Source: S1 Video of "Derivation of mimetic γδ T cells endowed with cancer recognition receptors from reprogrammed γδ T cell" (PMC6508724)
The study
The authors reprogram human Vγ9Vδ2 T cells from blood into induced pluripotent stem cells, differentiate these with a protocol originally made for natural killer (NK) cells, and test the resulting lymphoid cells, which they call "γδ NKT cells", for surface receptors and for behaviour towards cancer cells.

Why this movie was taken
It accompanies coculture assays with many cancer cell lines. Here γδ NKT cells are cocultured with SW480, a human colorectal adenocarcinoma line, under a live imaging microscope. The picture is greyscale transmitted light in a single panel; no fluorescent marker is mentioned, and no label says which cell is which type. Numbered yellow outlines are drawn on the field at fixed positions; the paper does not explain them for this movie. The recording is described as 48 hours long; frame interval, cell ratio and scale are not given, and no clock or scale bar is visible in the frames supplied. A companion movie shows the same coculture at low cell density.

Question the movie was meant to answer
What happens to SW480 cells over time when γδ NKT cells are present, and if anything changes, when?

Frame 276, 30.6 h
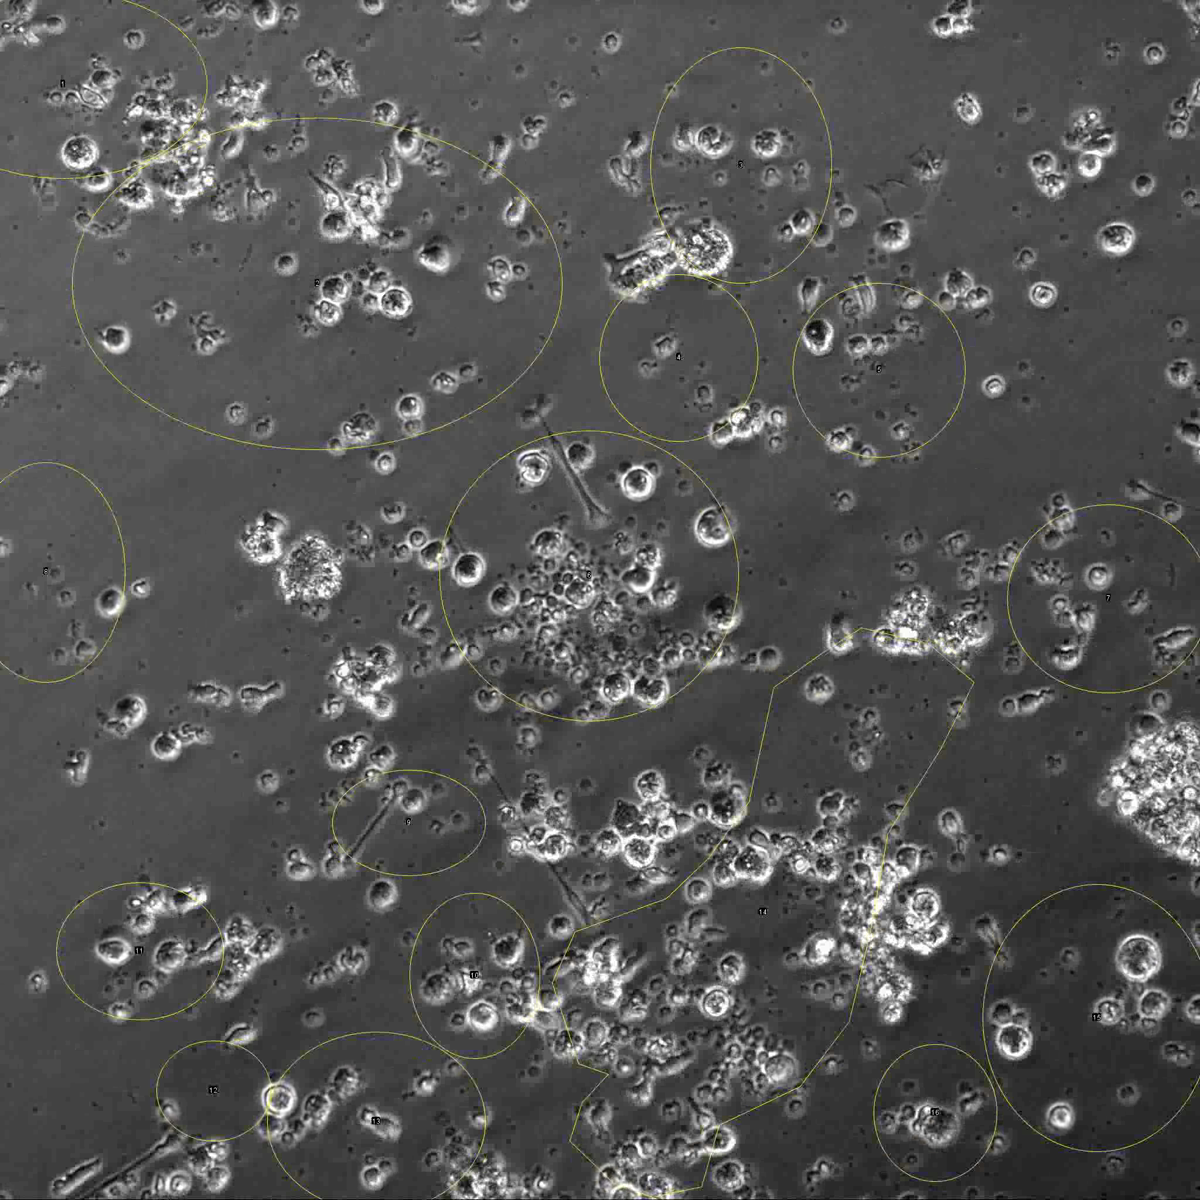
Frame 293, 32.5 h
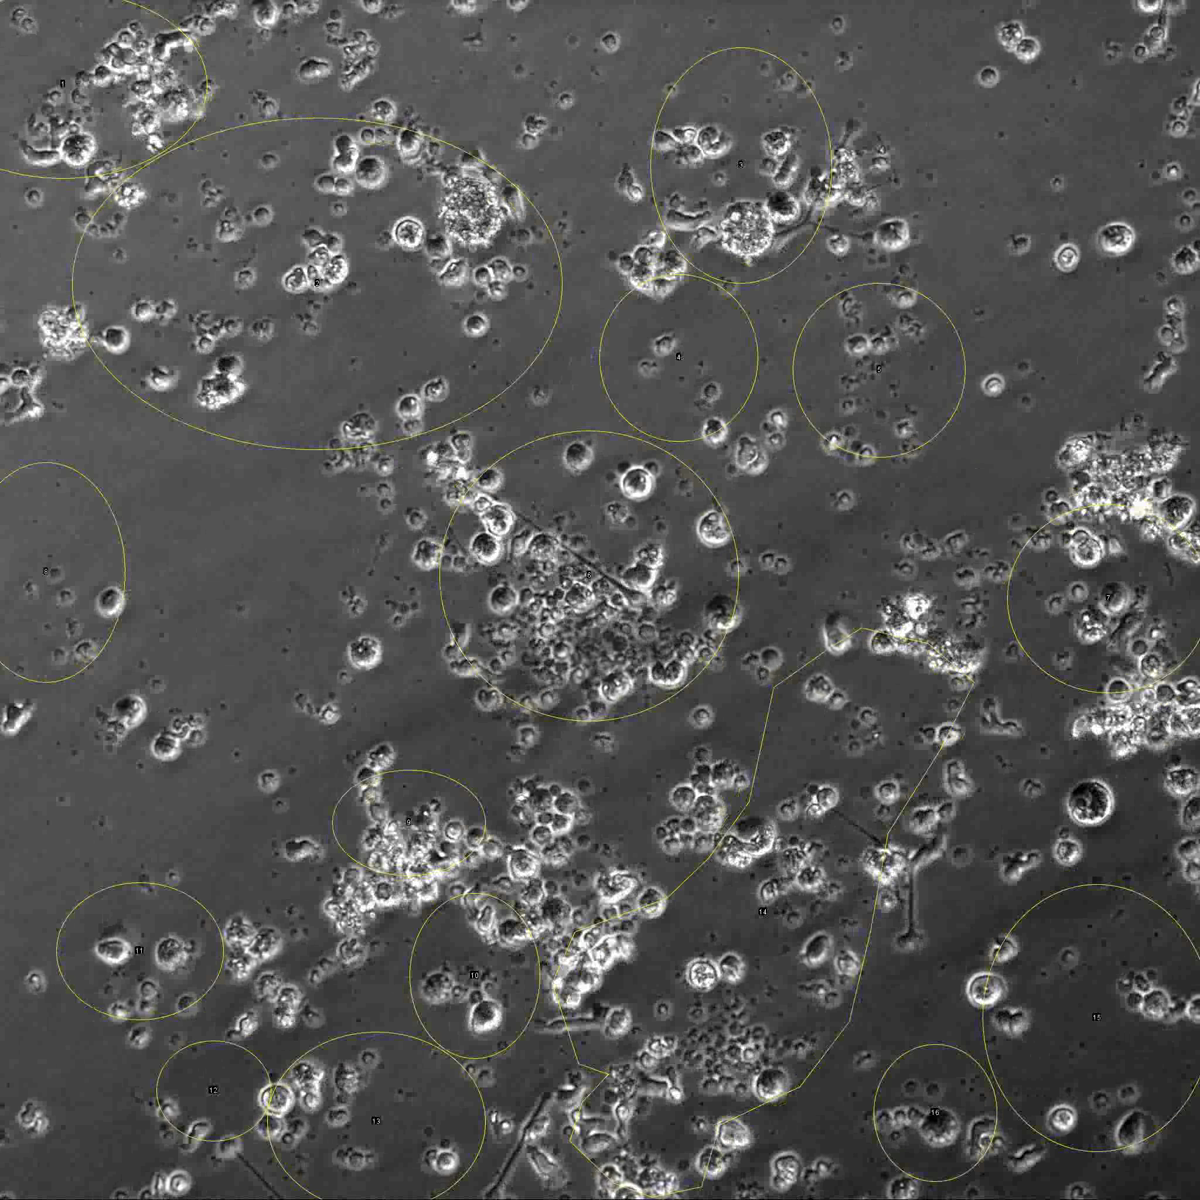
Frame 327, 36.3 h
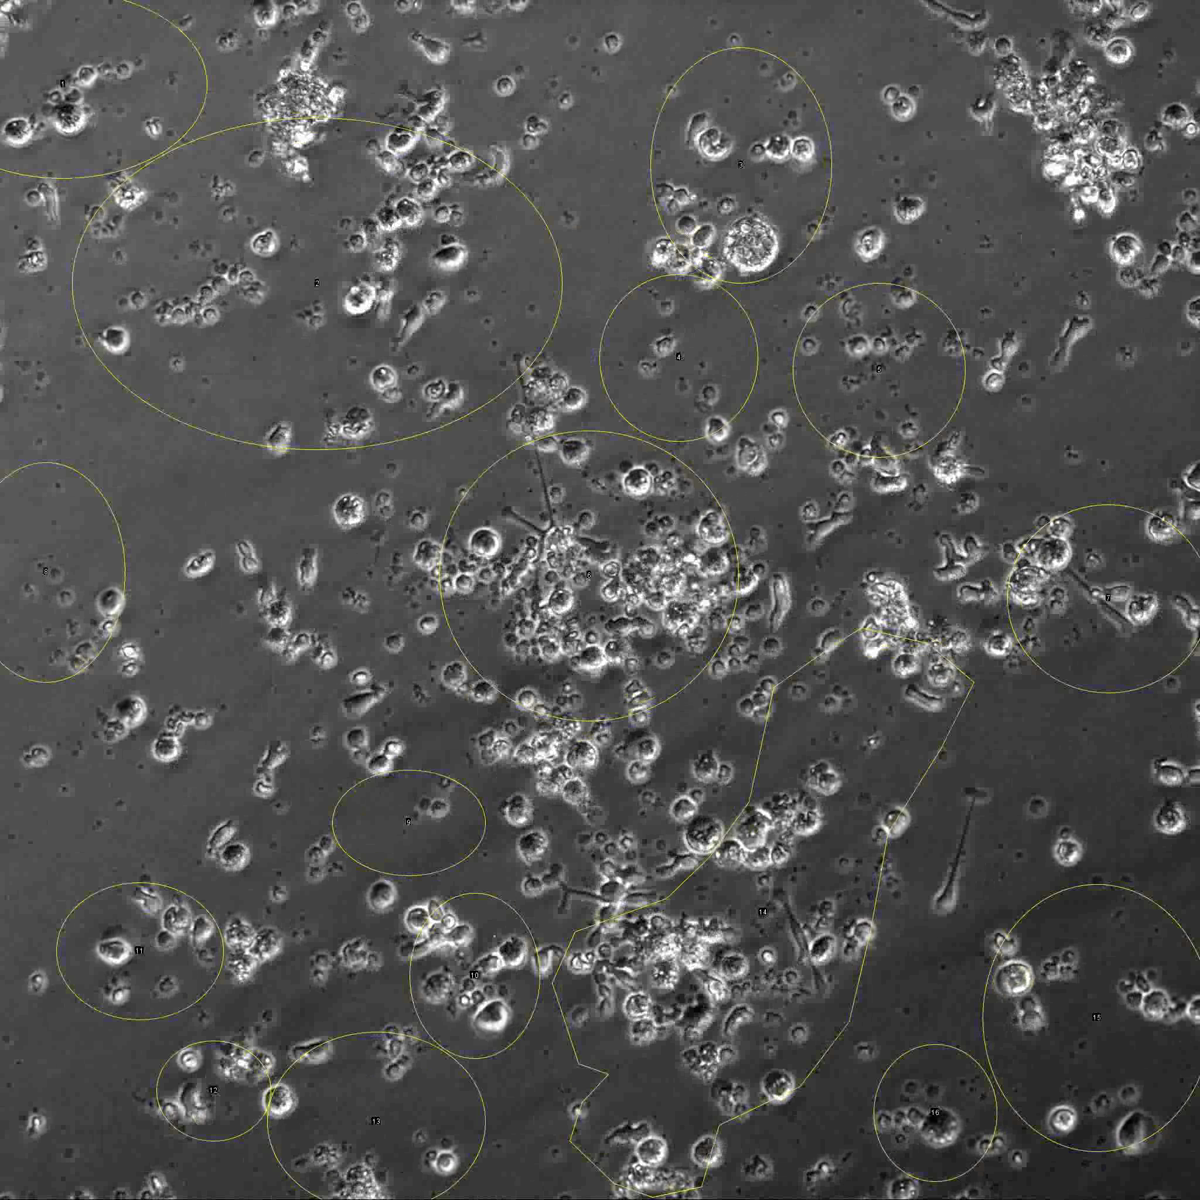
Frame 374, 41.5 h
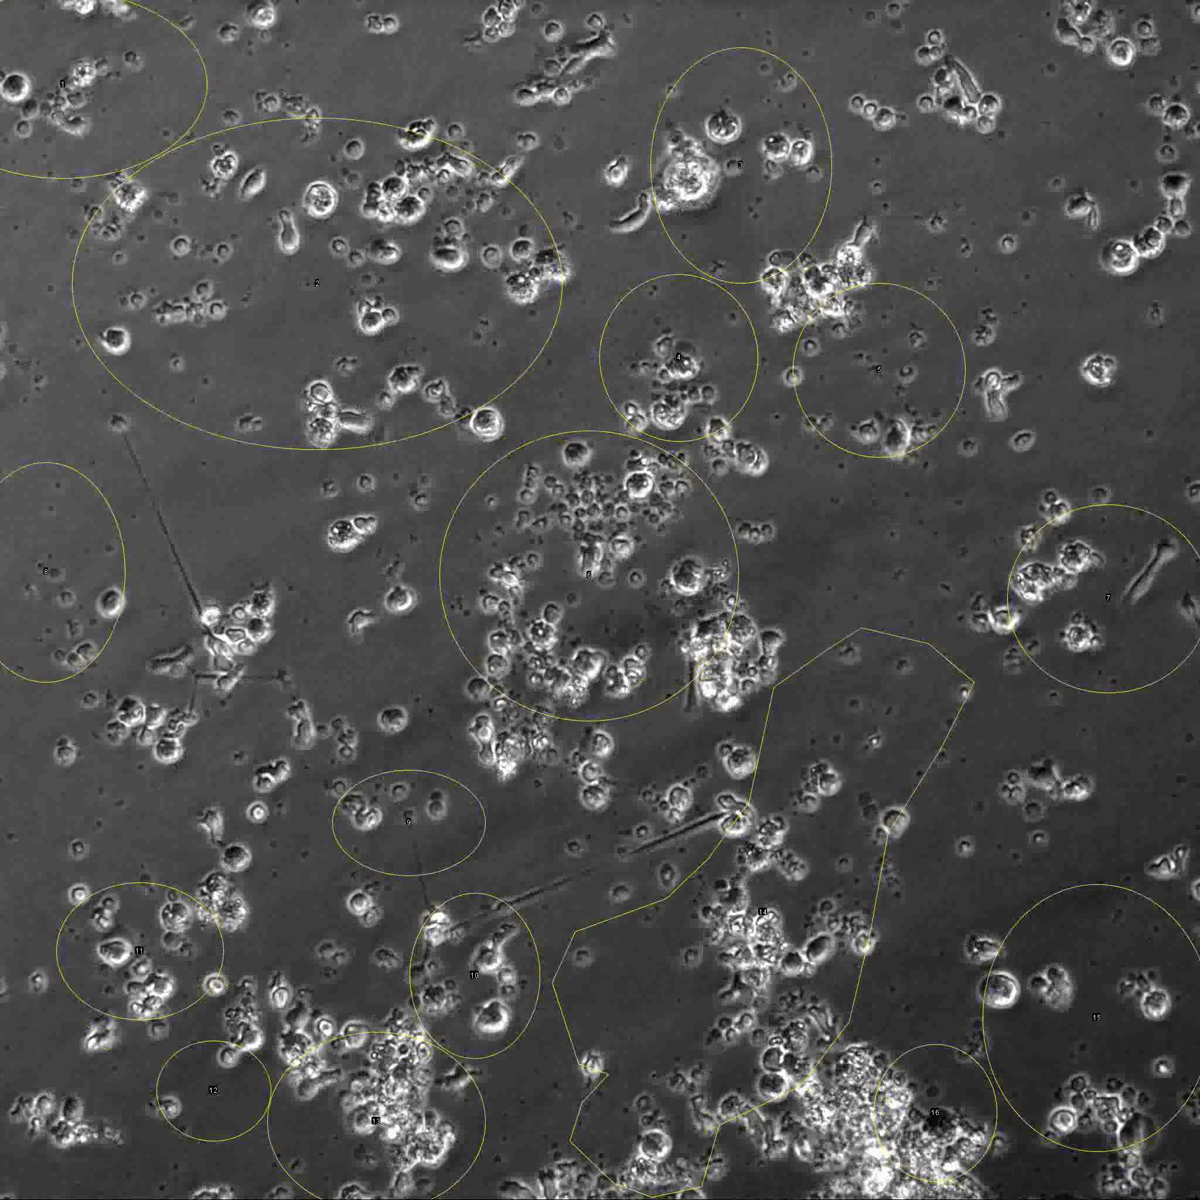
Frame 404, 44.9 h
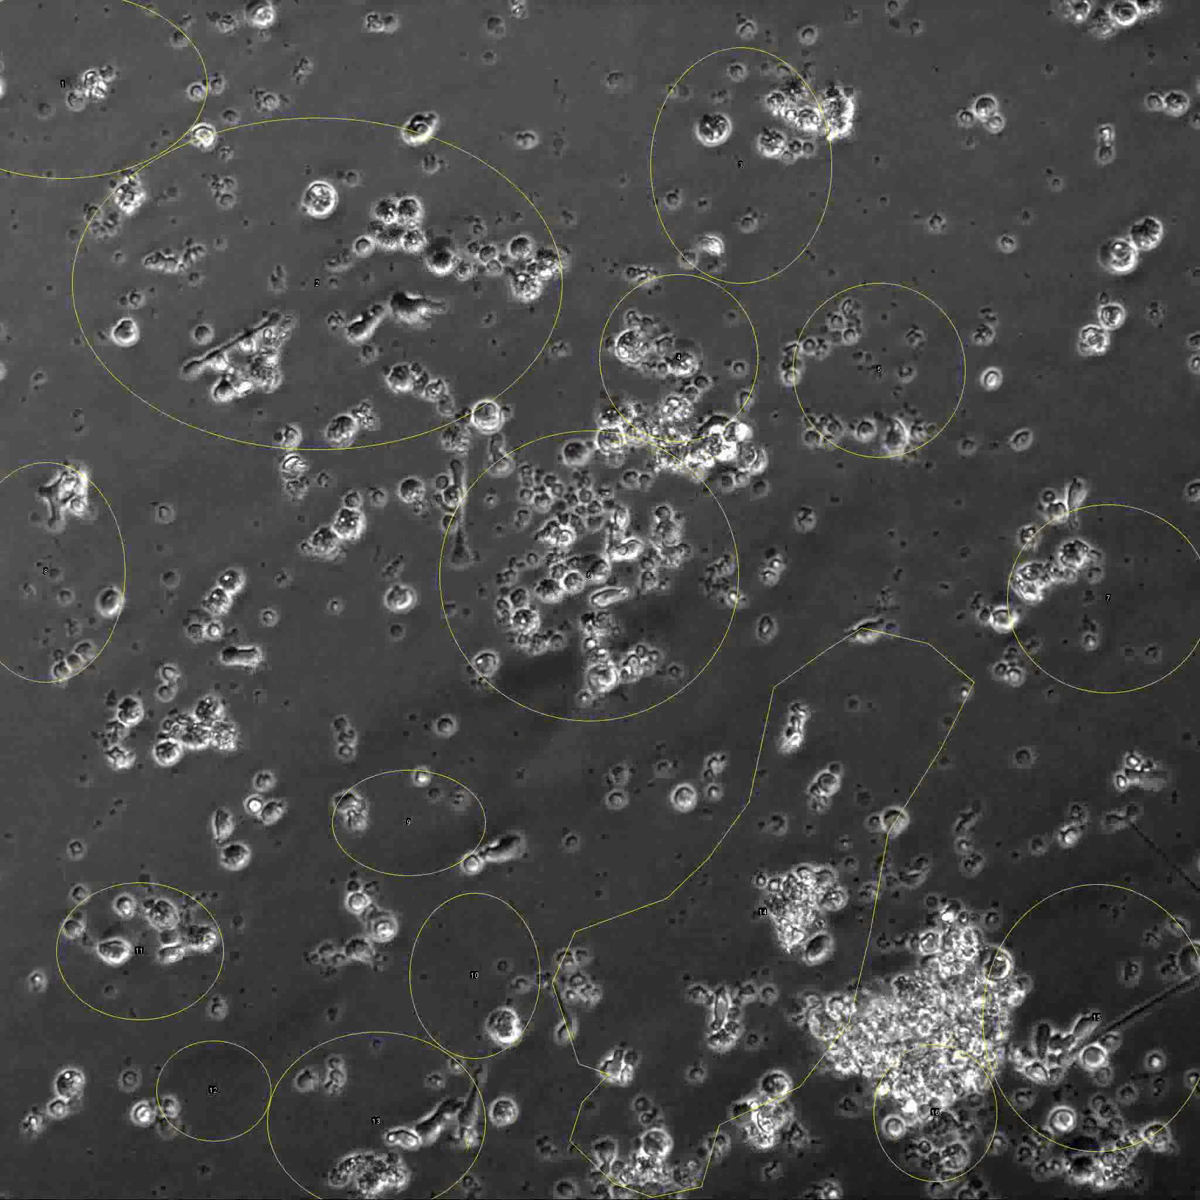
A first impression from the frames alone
Two-ended shafts lengthen and thin in open space without a clump pulling them. Seen: at 36.3 h a short shaft has a thick lower end and a small upper end; at 37.0 h a shaft at nearly the same place is much longer, thinner and has a smaller lower end. At 42.4 h another shaft, several rounded-cell diameters long, has a small swelling at each end and nothing large attached. Inference: thinning with lengthening fits one cell body drawn out at roughly constant volume, perhaps by two opposing fronts or a stuck rear, or two daughters or partners separating on a bridge. Classical nanotubes are too thin to explain a shaft this wide. A minor non-lymphoid cell from the iPSC differentiation is also possible.

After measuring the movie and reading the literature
Small crawling cells stretch into long rods
In both coculture movies some small motile cells, probably the engineered lymphocytes, become long two-ended rods in bare dish whose ends move apart over about an hour; three of eleven followed rods ended as one compact or short body, but the movies cannot settle whether most rods are one cell or two.

The tests that would decide this finding, a nuclear label and pictures fast enough to follow a body through its ending, cannot be run here. The volume test was run and is inconclusive: rod width sits at a floor of about 3 px, and the thinning seen in a first measurement was not reproduced in a stricter one.

What is seen is the lengthening. About 30% of frames are repeats, leaving one real picture per roughly 9.5 min. All 5 rods measured lengthened, by 2.5- to nearly 5-fold over several pictures, and both ends advanced in 4 of 5. The 36.3 h and 37.0 h shafts are one object, 109 to 277 px. No clump pulls these five, although at least 4 other sequences in the low-density movie involve rods touching clusters.

Whether a rod is one cell remains open. Of 11 followed rods, 3, all in the low-density movie, are replaced within one picture by a single compact or short body near one end, with nothing recognisable at the other. Two of these may be the same cell. Two rods in the original movie appear to break, and 6 endings cannot be read, two of them followed by two small bodies nearby. Starts are split too: single cells before two rods, pairs before two. Y-shaped rods in three sequences favour competing fronts. At matched length near 70 px the second rod of a pair had less length-times-width-squared than the first, which would fit splitting; near 130 px it had more.

I therefore rate one cell drawn out by competing fronts at 0.5, daughters crawling apart at 0.25 and a tether between two cells at 0.15. Mechanism is untested. The cells are probably lymphoid: they are small and motile, and the paper's Fig 3o, without cancer cells, contains one clear rod of about 75 um. That population includes CD3-negative NK-like cells, and stromal carry-over is not excluded.

The passages read and Figs 3, 5, 6 and S9 do not report the behaviour. The nearest paper opened is on dendritic cells that elongate and rupture when retraction of competing protrusions fails; neutrophil-like cells stretch between two fronts at a fork. What remains new is descriptive: such rods in an iPSC-derived lymphoid coculture on open dish. Rods were chosen because they were visible, and automatic counts failed, so no prevalence is given.

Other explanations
(a) Daughter cells crawling apart on a bridge, 0.25. For: pairs before K and L, two bodies after L and possibly F, apparent breaks in K and M. Against: 3 of 11 end as one body, immediate re-elongation A to B and C to D without visible mitotic rounding, and Y shapes. It may be the right reading for some S1 rods.
(b) Two separate cells joined by a tether after contact, 0.15. For: paired or touching cells before K and L. Against: the end pads are smaller than a whole lymphocyte, and A, B, C end as one body.
(c) Stuck rear with one crawling front: fits B (one end nearly still after 297) but not the other 4 of 5 measured rods. A variant of the best explanation.
(d) Non-lymphoid carry-over such as OP9-DLL1 stroma or myeloid cells, 0.07: coculture on OP9-DLL1 is in the Methods; no marker excludes it.
(e) SW480 strand or debris pulled by a clump, 0.02 for bare-dish rods: no clump at either end in 5 of 5 measured. Rods touching clusters (at least 4 sequences) were not tested.
(f) Artefact, 0.01 for the lengthening: repeats skipped, static neighbours do not move. Compression may erase faint segments, so both apparent breaks are uncertain.

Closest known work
Nearest: PMC7265309 (opened, passages). Dendritic cells with depolymerised microtubules or lacking Lfc keep competing protrusions, elongate and can rupture into motile pieces. Same: competing protrusions, elongation, possible rupture. Different: perturbed dendritic cells in channels or gels. What is left as new is only a descriptive case: rods in an iPSC-derived lymphoid coculture on open dish with no cytoskeletal drug mentioned, 3 of 11 ending as one body.
PMC10150694 (opened, passages): HL60 neutrophil-like cells at a forked channel stretch between two fronts and retract one; confined and obstacle-imposed.
PMC2645504 (opened, passages): model and review of Dictyostelium cytokinesis B and C, opposite edges pulling a cell apart with a thin cable; different organism.
PMC2928276 (opened, passages): T-cell receptor activation or active Rac gives T cells multiple lamellipodia without a uropod; no rods in the passages returned.
Not opened, abstracts only: PMC9630475, PMC3808352, PMC2808253 (uropod retraction and Rho/ROCK polarity). DOCK8 'cytothripsis' is from memory; the search gave no primary paper.

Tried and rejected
Constant-volume test: apparent support in a check was not reproduced by the row-wise repeat, so the claim is dropped. My earlier argument that unchanged width between cycles rules out halving is also dropped: the floor hides it, and the ~70 px comparison goes the other way. Automatic rod counting: too slow, missed visible rods at S2 152 and 292, then flagged SW480 borders and debris; no prevalence or time trend is claimed. S2 crops at 96-117 and 340-362 showed few or no rods. The 11 rods were chosen because they were visible, not sampled at random. Two last searches were refused, so absence from print is not established.

